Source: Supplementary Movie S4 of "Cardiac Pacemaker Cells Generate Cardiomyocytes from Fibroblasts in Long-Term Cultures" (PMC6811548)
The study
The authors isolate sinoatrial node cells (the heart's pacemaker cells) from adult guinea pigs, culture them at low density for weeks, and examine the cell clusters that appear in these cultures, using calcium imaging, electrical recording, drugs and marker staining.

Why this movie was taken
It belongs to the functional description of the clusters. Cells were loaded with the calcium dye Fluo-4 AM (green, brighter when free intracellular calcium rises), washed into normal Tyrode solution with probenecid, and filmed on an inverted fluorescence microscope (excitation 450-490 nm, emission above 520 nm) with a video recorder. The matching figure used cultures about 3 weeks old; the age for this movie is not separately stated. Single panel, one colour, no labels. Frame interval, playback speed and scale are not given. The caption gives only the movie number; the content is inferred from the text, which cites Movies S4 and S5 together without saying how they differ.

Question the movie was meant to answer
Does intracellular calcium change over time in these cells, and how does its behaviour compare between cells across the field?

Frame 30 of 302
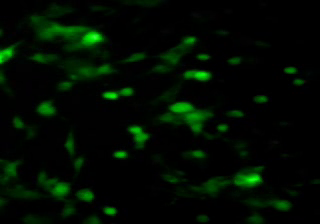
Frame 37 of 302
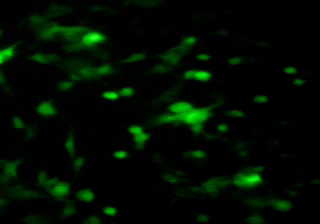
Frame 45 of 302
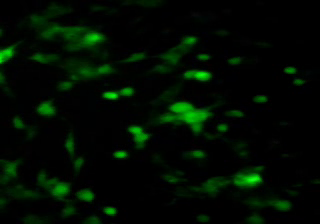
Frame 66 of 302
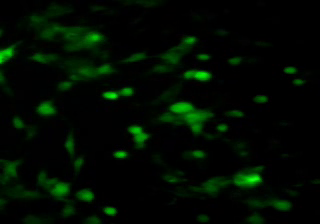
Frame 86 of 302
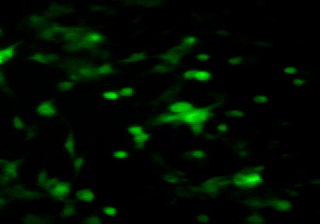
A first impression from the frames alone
The site or order of initiation changes within one repeating unit: body and strap rise together in the first two discharges, but the core leads in the last two. Seen: at frames 30 and 105 the strap and body have both risen, and at 105 the strap is already bright while the body is only moderately up. At 178 the core alone is bright and the strap is at rest; the strap joins by 181. At 259 the core is near saturation while the strap is only partly up. The earlier notes put the core's start near 175 and 255, two to five frames before the strap. Known: pacemaker cells can be started by local ryanodine-receptor release acting through sodium-calcium exchange, and the leading site can shift between coupled cells. Inference: either the initiation site moved within one cell, from membrane-triggered to local-release-triggered, or a core cell and a strap cell are coupled with a lengthening delay. Two discharges of each type are too few to call a trend, but a switch of leader inside so small a unit was not anticipated by the background.

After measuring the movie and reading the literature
A small heart-cell unit swaps which part leads
In one small unit of cultured heart pacemaker-type cells, the elongated part lit up with calcium just before the rounded part in two pulses, but in the next two pulses the rounded part started alone, slowly, about 2 to 4 video frames before the elongated part.

What decides cause is missing: there is no membrane outline, voltage trace or drug test for this unit, and its core is saturated. What follows is firm on timing and tentative on mechanism.

The upper-left unit of Movie S4 looks like a rounded bright body with a crescent-shaped flank and a long strap. It discharges four times, about 75 frames apart; a central unit discharges six times, about 47 frames apart. The first reader said that body and strap rise together in the first two discharges and that the core leads in the last two. The pixels confirm this in 4 of 4 discharges of this one unit, with a refinement: in the first two the strap leads slightly.

At half-rise the core lags the strap by 0.7 and 0.8 frames, then leads by 2.9 and 1.9. The core's own rise is slower when it leads, about 3 frames against 1.5-1.9; the strap always rises in 1.1-1.4. The unsaturated right edge of the core shows the same reversal, but the top edge, perhaps mixed with strap light, barely leads. The central unit shows no switch in six discharges. In Movie S5, 50 unit-discharges and 60 pair-discharges show no comparable swap. So this is 1 unit, in 1 of 2 fluorescent movies examined.

I infer two overlapping coupled cells, one rounded and one spindle-shaped (about 55%). In both core-led discharges an ellipse brightens alone, then crescent and strap light together. One cell with a slow local calcium release ahead of its action potential remains a serious rival (about 33%): the core's edge creeps outward, and the flank begins slightly before the strap, though blur and saturation could do this. That the core triggers the strap is not shown: in discharge 3 the core was early but the strap kept its interval. A lengthening delay is not supported. Light damage late in the movie is untested; comparable cells slow and become irregular under Fluo-4 light.

The passages I read describe the transients as synchronised in many clusters, and Fig. 3A-b plots one regular trace. Fig. S2 shows several driver cells in a beating cluster, not switching. Local release that varies between beats is established in isolated sinoatrial cells, guinea pig included. The nearest paper opened cites cells whose local releases precede a neighbour's transient in intact tissue; its two primary sources could not be opened. Leading-site shift is classical at tissue scale. What is left is a small, clear example of known behaviour within one cultured unit. A membrane stain, faster unsaturated imaging and a longer recording would decide between one cell and two.

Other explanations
1. One cell in which slow local calcium release or a wave in the body precedes the cell-wide discharge in 2 of 4 and not in the other 2. About 33%. For: left half-max edge creeps 90, 88, 87, 84 px over frames 178-181 and 90, 88, 86, 84 over 257-260; right part of core leads its centre by about 0.8 frame in both; flank rises slightly before strap at 10%. Against: edge growth is inflated by saturation and blur; the flank's main rise goes with the strap; the two footprints are complementary.
2. Two independent oscillators with nearly equal periods. About 8%. For: the core came early in discharge 3 without moving the strap. Against: four cycles within 3 frames. Four discharges cannot exclude it.
3. Artefact (saturation, compression, focus, drift). About 4%. For: saturated core, compressed video, top edge shows almost no lead. Against: onset times, right edge, flat controls, no repeats.
4. Light damage or calcium loading late in the movie as the cause of the changed order, within any of the above. Untested; the frame rate is not given. Increased cycle length and variability after about 12-40 s of Fluo-4 light is reported for single rabbit sinoatrial cells (PMC3695077).

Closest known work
Nearest opened: PMC9780451, which cites intact sinoatrial tissue where some cells generate only local releases that precede action-potential calcium transients in adjacent cells, and models calcium-oscillator cells driving an excitable cell. Same: a calcium rise ahead of a neighbour's discharge. Left as new: the reversal of order between successive discharges in one small cultured unit. Its primary papers PMC9665104 and PMC9665107 could not be opened, so they may already show this.
PMC3695077 (opened): in single rabbit sinoatrial cells, local releases vary beat to beat and relate to cycle length. Differs: small submembrane events in isolated cells.
PMC5612473 (opened): the same in guinea-pig sinoatrial cells; releases vary each cycle, mainly at the cell border. Differs: here a whole rounded body brightens.
PMC8069964 (opened): review of leading-pacemaker shift at tissue scale.
PMC3883750 (opened): stem-cell-derived cardiomyocytes with a diastolic calcium rise alongside depolarisation; no order switch in the passages read.
PMC9541716, PMC4452796 (search abstracts only, not opened): beat variability or spatial instability in cardiomyocyte cultures.

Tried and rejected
Saturation as sole cause: rejected by onset times and the unsaturated right edge, although the top edge hardly leads. Frame repetition: none. Drive from the central unit: its upstroke coincides with the core's in discharge 3 only, 1 of 4. NMF on unsaturated pixels and edge tracking for a wave: inconclusive on one cell or two. Lengthening delay: not supported, the lead was 2.95 then 1.90 frames.

